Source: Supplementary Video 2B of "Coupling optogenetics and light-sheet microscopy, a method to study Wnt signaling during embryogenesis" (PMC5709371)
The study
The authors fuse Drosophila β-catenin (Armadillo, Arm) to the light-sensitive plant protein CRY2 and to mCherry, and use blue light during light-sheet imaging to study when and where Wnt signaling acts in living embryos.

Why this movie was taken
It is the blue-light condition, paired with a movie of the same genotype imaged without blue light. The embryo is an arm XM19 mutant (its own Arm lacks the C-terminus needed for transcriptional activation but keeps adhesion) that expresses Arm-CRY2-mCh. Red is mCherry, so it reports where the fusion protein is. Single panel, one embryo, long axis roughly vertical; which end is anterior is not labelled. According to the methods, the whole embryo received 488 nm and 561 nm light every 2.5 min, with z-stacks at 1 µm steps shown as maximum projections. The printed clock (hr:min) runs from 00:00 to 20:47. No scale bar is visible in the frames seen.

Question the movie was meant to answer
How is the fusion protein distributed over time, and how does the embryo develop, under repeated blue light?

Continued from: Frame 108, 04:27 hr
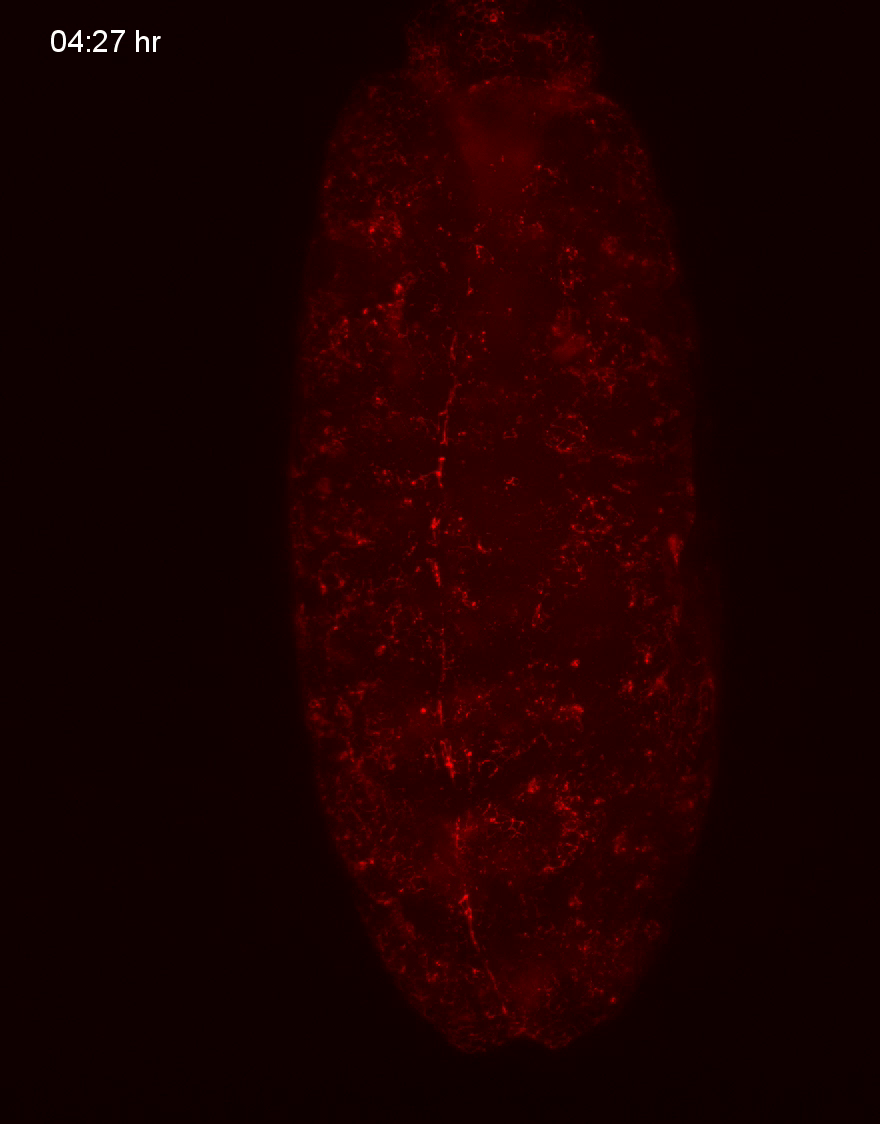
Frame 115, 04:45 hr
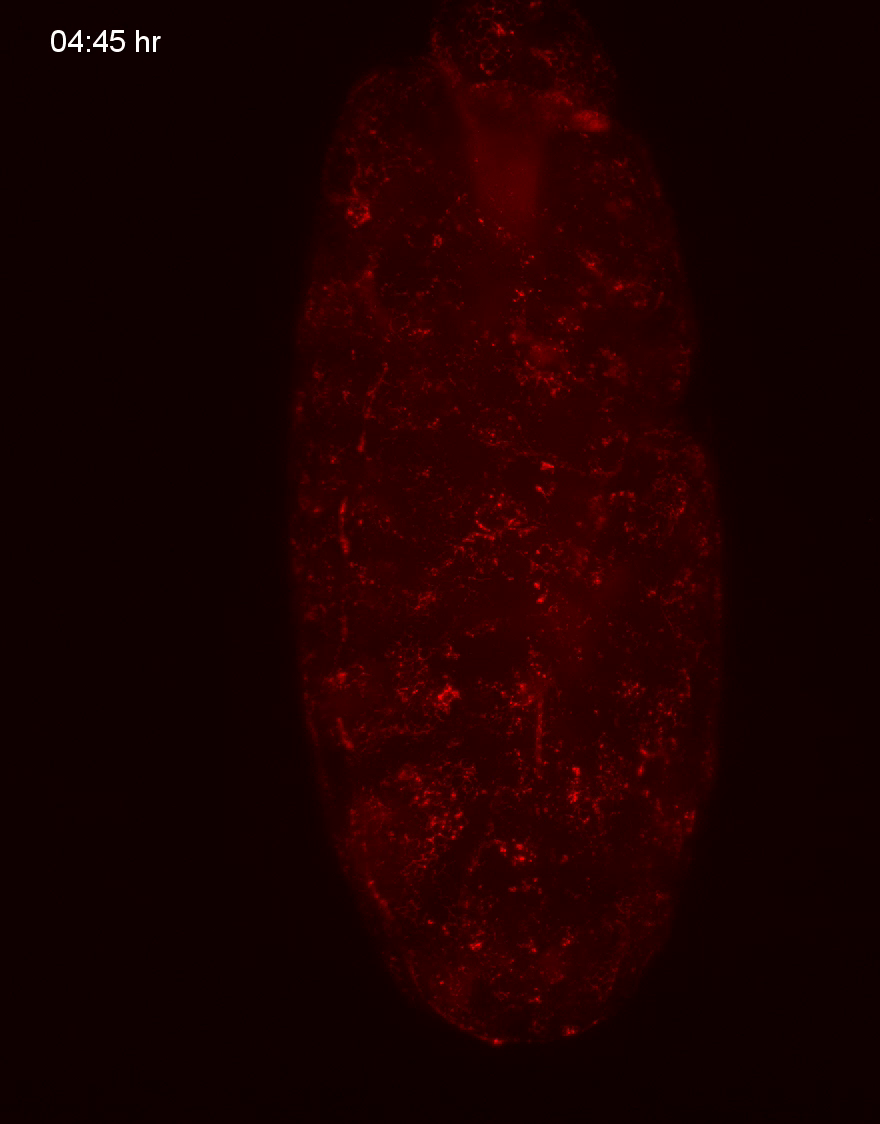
The embryo's trunk is rolling about its long axis, bringing lateral ectoderm into view. The ventral midline seam and the dense patches of Arm-CRY2-mCherry borders beside it travel together toward one flank while the body outline stays centred. Most of the turn occurs between 04:30 and 04:40, then it slows. Tissue movements can roll embryos inside the vitelline membrane, but slipping in the mount is possible.

The body twists rather than turning as one piece: mid-trunk tissue moves sideways by about a tenth of body length, head tissue by only a few percent. The anterior wedge stays put like the head around it, so its failure to follow the seam does not count against its being the stomodeum.

Exposed by the turn are a straight longitudinal line of borders in the posterior trunk and a deep notch on the opposite flank, ahead of a rounded shoulder. These might mark folds between the two arms of the germband, or its tip. The seam leaves the posterior pole and the notch there disappears. Forward sliding of the trunk slows as the roll takes over, but the sliding before 04:30 had little sideways component, so roll does not explain it and germband retraction remains likely, though its completion is not seen. Cell borders remain organised during the turn; Wnt output is not reported.

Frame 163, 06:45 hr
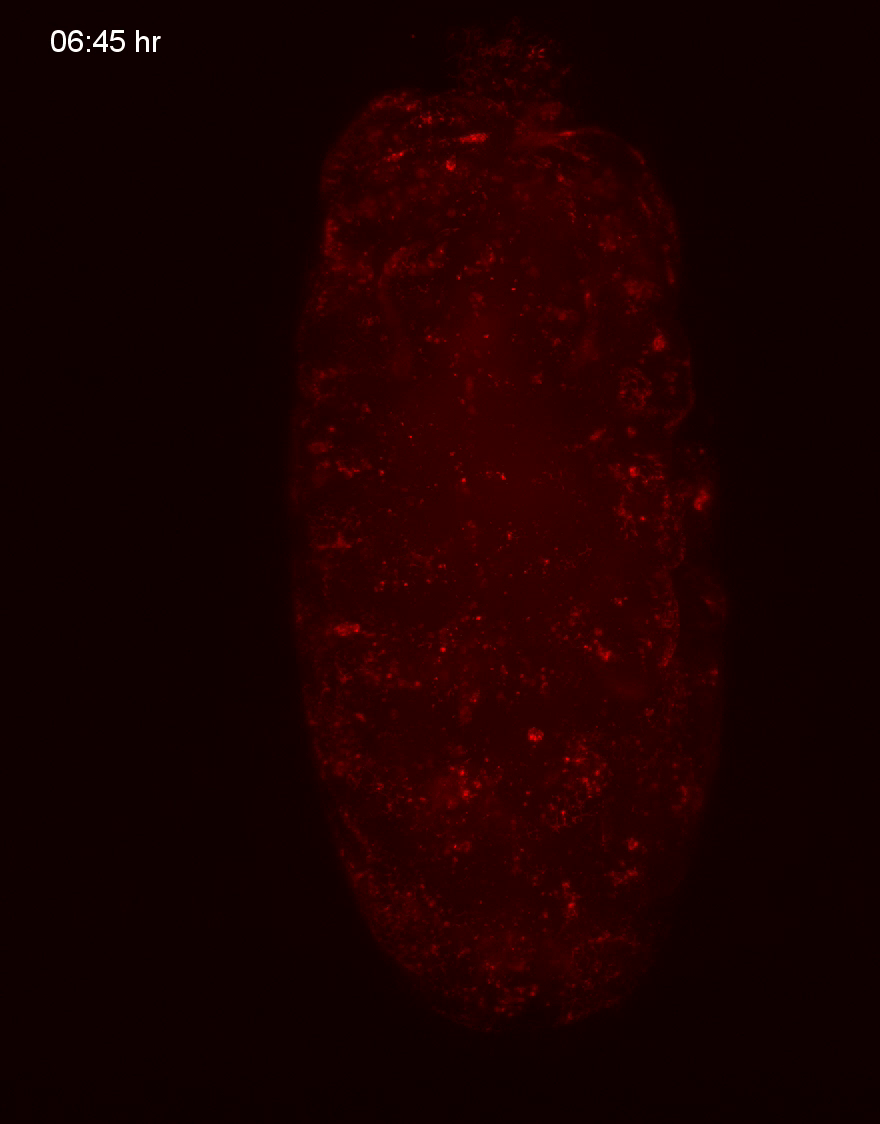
The trunk rolls back toward a ventral view and its epidermis takes on a segmental form. By 05:05 the midline seam has swung back from the flank, bringing lateral patches with it, and the turn slows after about 05:25. The earlier roll was therefore transient.

Arm-CRY2-mCherry also redistributes. The beaded seam breaks up by 05:25 to 05:45, and border nets thin into scattered spots and compact rosettes over a smoother haze. Total signal barely changes while the area held in sharp clusters falls by roughly 40% from 04:07 to 06:45, so bleaching is unlikely. Probably the midline and neuroectoderm are losing apical junctions as cells leave or remodel, or moving deeper. A companion embryo carrying Arm-EGFP and developing normally also loses its midline line as its segments become grooved, so this loss may be normal rather than a light effect.

Near the head, two hazy elongated bodies flank the midline, clearest from 06:05. They are probably the internalised salivary glands, which supports the placode reading. The wedge fades and fills in while the head lobe narrows behind a transverse cleft, perhaps as head segments rearrange.

Repeated lateral clusters on one flank and a scalloped tissue edge on the other suggest segmental bulging. Gross morphogenesis continues; these frames cannot show whether Wnt-dependent cell fates are maintained.

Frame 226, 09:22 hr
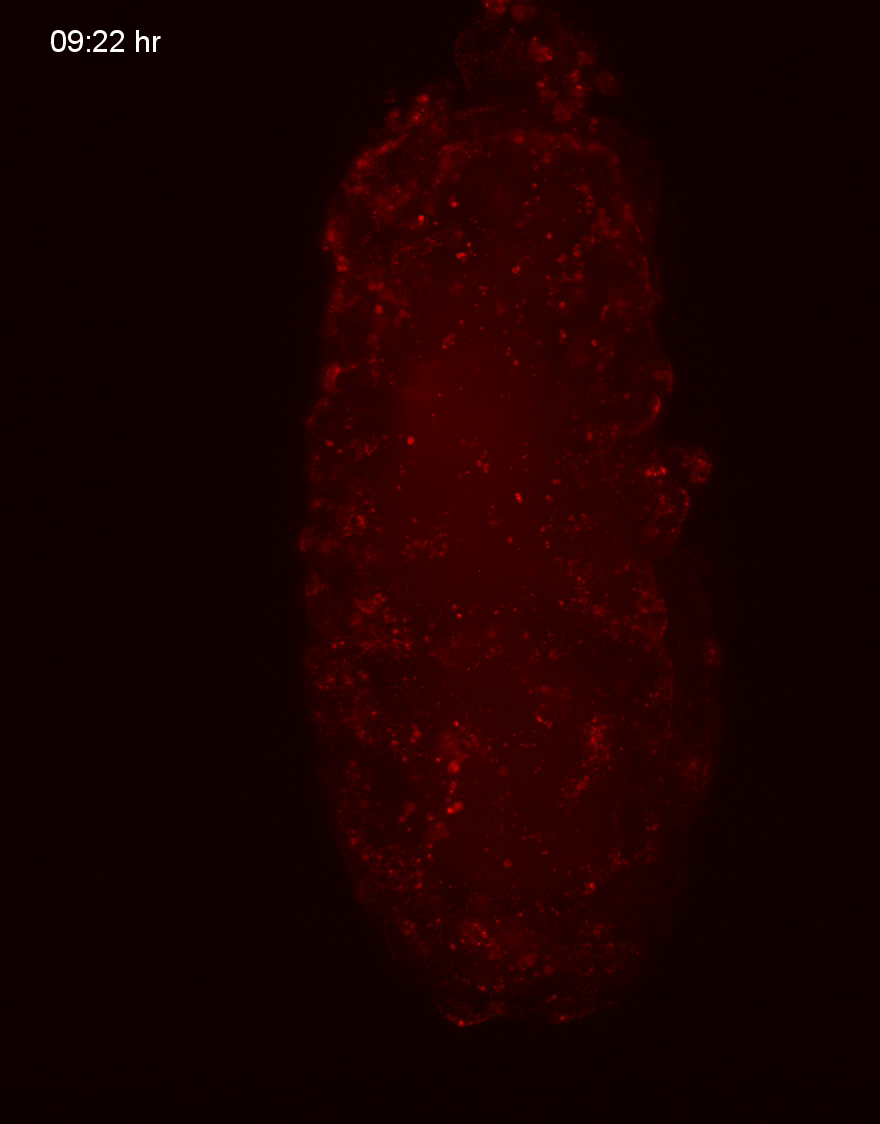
The head is losing its compact form. The cap ahead of the transverse cleft first shrinks toward the trunk until about 07:27, as if head involution were beginning. From about 07:35 it breaks into rounded, Arm-CRY2-mCherry-bearing bodies, and this loose clump spreads farther forward by 09:22 while the adjoining trunk narrows and its edge roughens. Normal head involution would keep drawing this tissue inward, so I now favour failed involution, with cells rounding up or being shed, over the orderly head rearrangement I suggested before. Loss of Wingless signaling disrupts head development and causes cell death in other work, which fits; weakened adhesion, mechanical damage or phototoxicity could do the same.

The probable salivary glands remain visible until about 08:10, then blur, perhaps moving deeper. A smooth glow strengthens in the central anterior trunk, late in the interval; it could be nerve cord, or gut with yolk autofluorescence.

Lateral epidermis keeps its lobes and one protruding cluster on the flank, but its fusion protein stays in scattered puncta rather than continuous borders. The companion embryos, one of this genotype without blue light and one carrying Arm-EGFP, both end with a smooth, closed head. That favours a light-dependent effect of the fusion, but with one embryo each and different imaging doses, it does not prove Wnt inhibition.

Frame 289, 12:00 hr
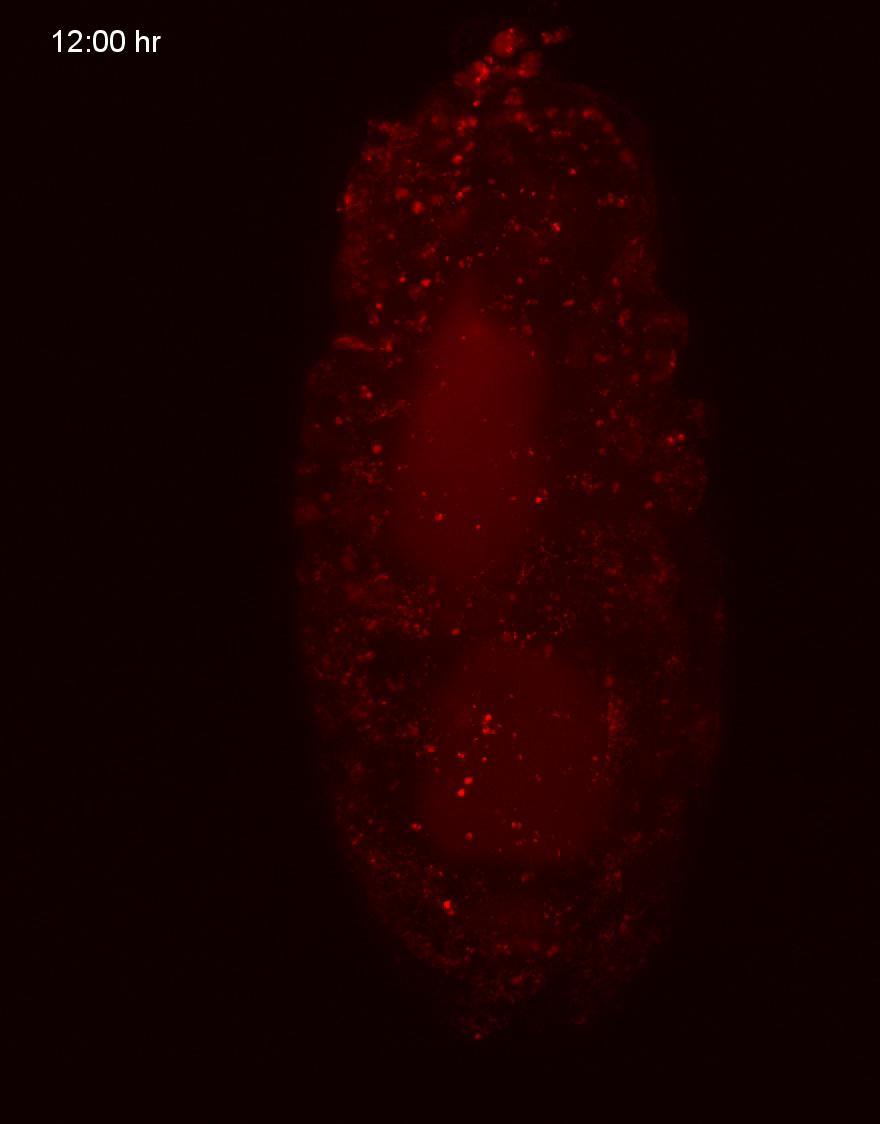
The midgut is probably gathering its yolk into separate chambers. The smooth glow in the anterior trunk gains contrast gradually from before 09:30 and becomes a tapered, firmly bounded body by about 11:15. A rounder one is faintly visible in the posterior trunk by about 09:45, outlined by about 10:30, and still brightening at 12:00. Two broad bodies with a darker gap fit gut better than the nerve cord I also considered. The glow may be yolk autofluorescence rather than Arm-CRY2-mCherry.

In other work, the middle midgut constriction needs Wingless acting through TCF-dependent transcription (PMC11977022). If this gap is that constriction, Wnt blockade is incomplete in the gut; incomplete gut fusion or overlying tissue could also produce it, and the gap is there from the time both bodies can be seen.

The loose head clump compacts, and after 11:07 the gap to the trunk narrows, but some rounded bodies still lie outside, so involution remains abnormal. Larger fusion-positive bodies populate the anterior tissue, perhaps dying cells or macrophages carrying debris. One lateral fold persists as a notch, while the protruding flank cluster is drawn in or lost; continuous cell borders do not return.

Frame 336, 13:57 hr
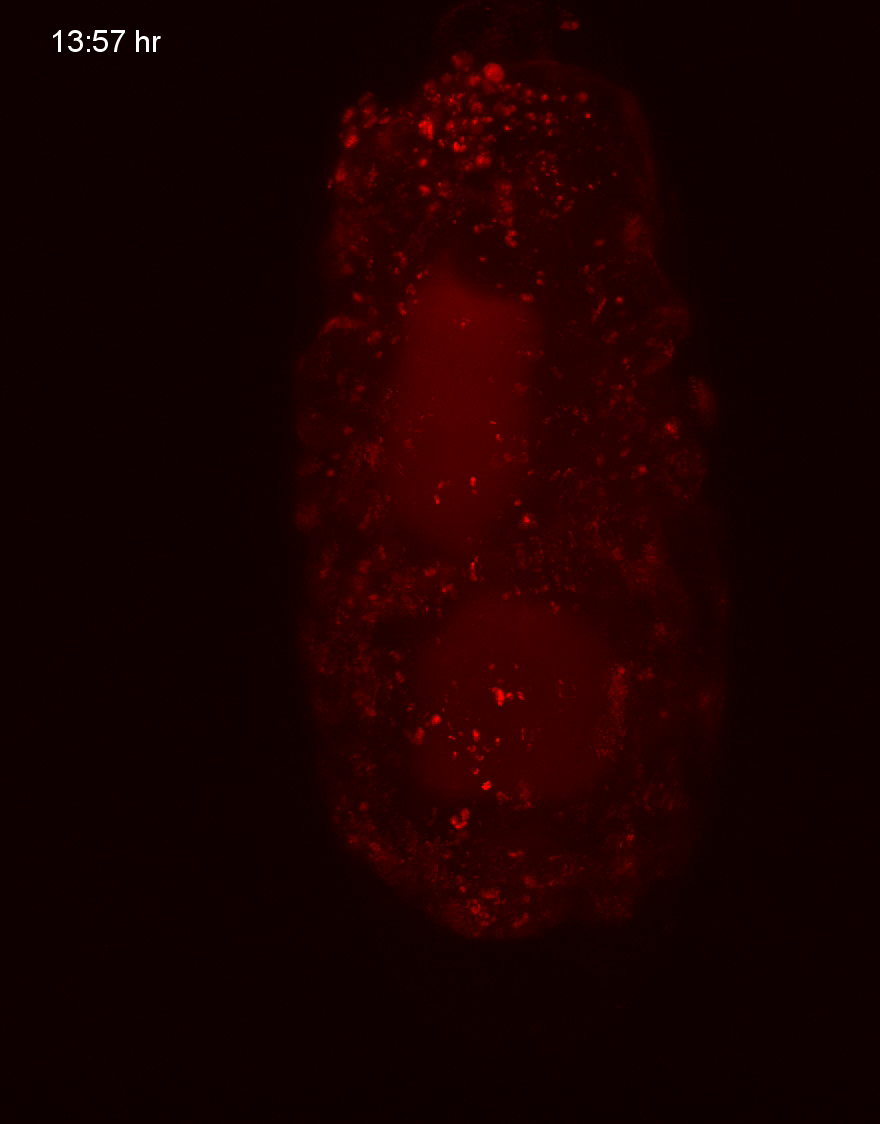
The embryo is shortening along its anterior-posterior axis, and its tissue has begun to jerk. From about 12:15 to 12:30 Arm-CRY2-mCherry spots match less well from one frame to the next, and some appear as short parallel rows, as if tissue moved during a z-stack. In other work the first muscle twitches come at stage 16 and start in the muscles themselves (PMC3631234), which this could be. The posterior pole draws toward the head by roughly a tenth of body length, slowly at first and fastest after 13:37, while the lateral lobes of the anterior trunk hardly move, so this is not simple drift. Muscle contraction or epidermal retraction could cause it. In other work *arm* and *wingless* mutants form short bodies, but this late, rapid shortening could equally reflect declining tissue health.

The probable midgut chambers are carried along: the posterior one shifts forward and becomes more compact, and the anterior one's tapered tip becomes blunter. The two stay separate, but no further constrictions appear. In the companion embryo without blue light the gut had become narrow, coiled loops by a similar clock time, so midgut morphogenesis here is probably delayed or blocked.

Rounded bodies carrying Arm-CRY2-mCherry pack against the front of the trunk as the protruding clump settles back, leaving stray fragments outside. Together with similar bodies gathering over the posterior gut, they could be dying cells or debris-laden macrophages. Orderly head involution still looks unlikely, and none of this directly reports Wnt output.

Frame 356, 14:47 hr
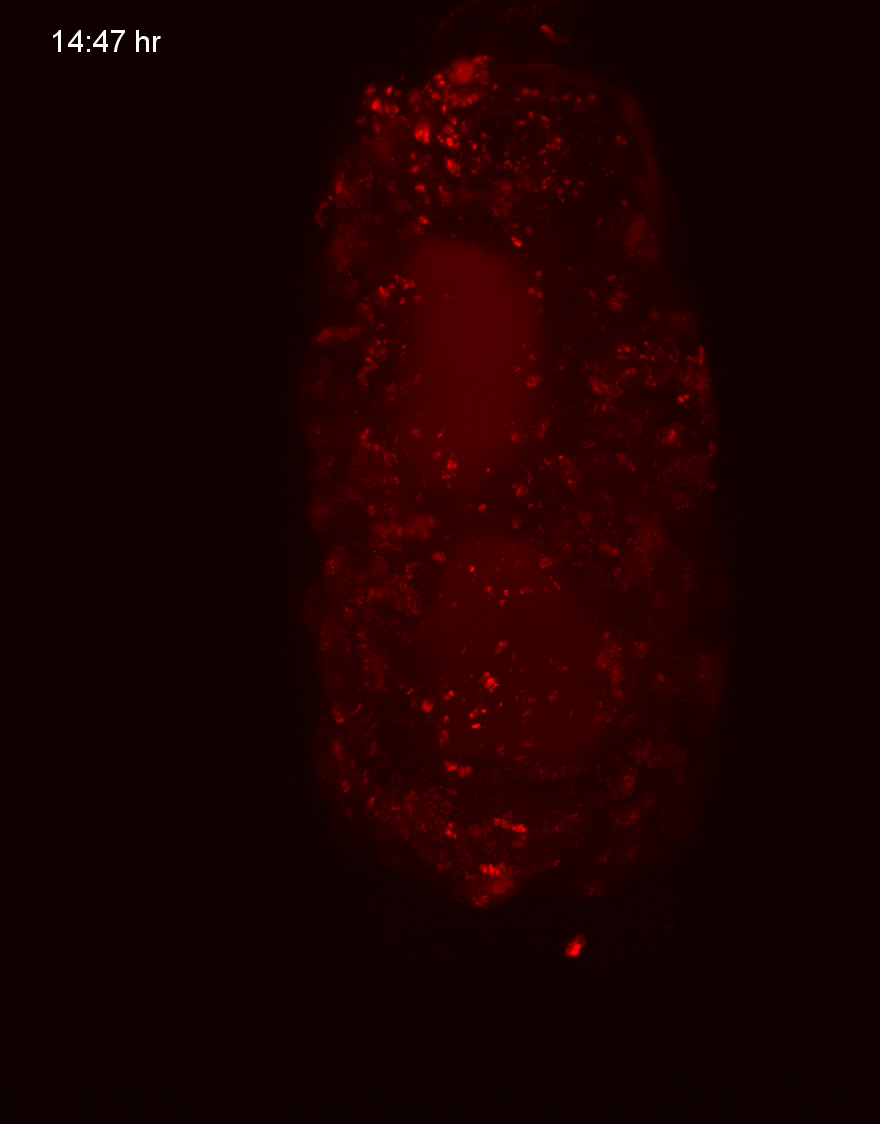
The body is still being pulled shorter, and muscle twitching now looks the likelier cause, at least in part. The posterior pole advances by 14:30, slips back at 14:40, then advances again and tapers to a point, as expected if the tissue contracts and relaxes. Some Arm-CRY2-mCherry clusters also appear as short rows of repeated spots, probably because they moved between slices of one z-stack. In other work, *Drosophila* muscles begin contracting at late stages, so some neuromuscular or muscle function may survive despite the abnormal head. Contraction of the epidermis or of unhealthy tissue could still contribute.

Both probable midgut chambers move steadily toward the head, the posterior one more, but they form no further constrictions. This fits stalled gut morphogenesis without identifying Wnt as the cause.

A bright fusion-bearing body appears outside the posterior pole at 14:40 and lies farther out by 14:47. It is probably a shed cell or debris in the perivitelline space, suggesting that tissue loss is not limited to the head, though its origin is not seen.

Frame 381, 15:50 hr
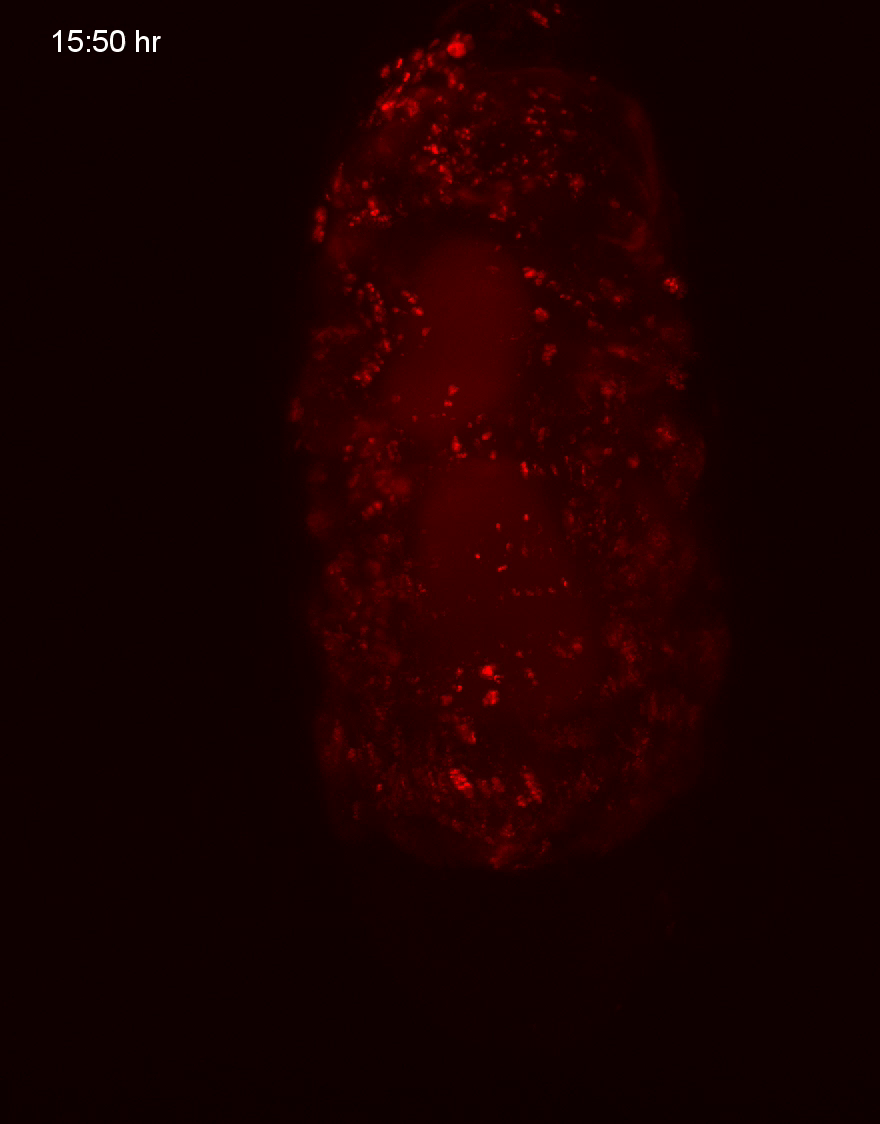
The gut is becoming more compact and the trunk keeps twitching, while its shortening slows. The anterior midgut chamber holds its front edge but draws in at the back, and the posterior chamber moves steadily forward with its leading end narrowing, so the gap between them shrinks. Gut muscle contraction or crowding in the shortened body could do this. Neither chamber subdivides, so midgut morphogenesis still looks stalled.

The posterior pole creeps forward through the whole hour at about half its earlier pace, with small reversals, and changes from a point to a blunter curve. Paired clusters of Arm-CRY2-mCherry ahead of it are carried forward too, and repeatedly break into short parallel rows, as expected if tissue moves during a z-stack. Some contractility therefore probably persists, though unhealthy tissue could also contract.

The shed body drifts farther from the pole and is gone by 15:30, supporting free debris. Fusion-bearing bodies spread along the front margin and flanks, with no sign of head involution recovering; Wnt output is still unreported.

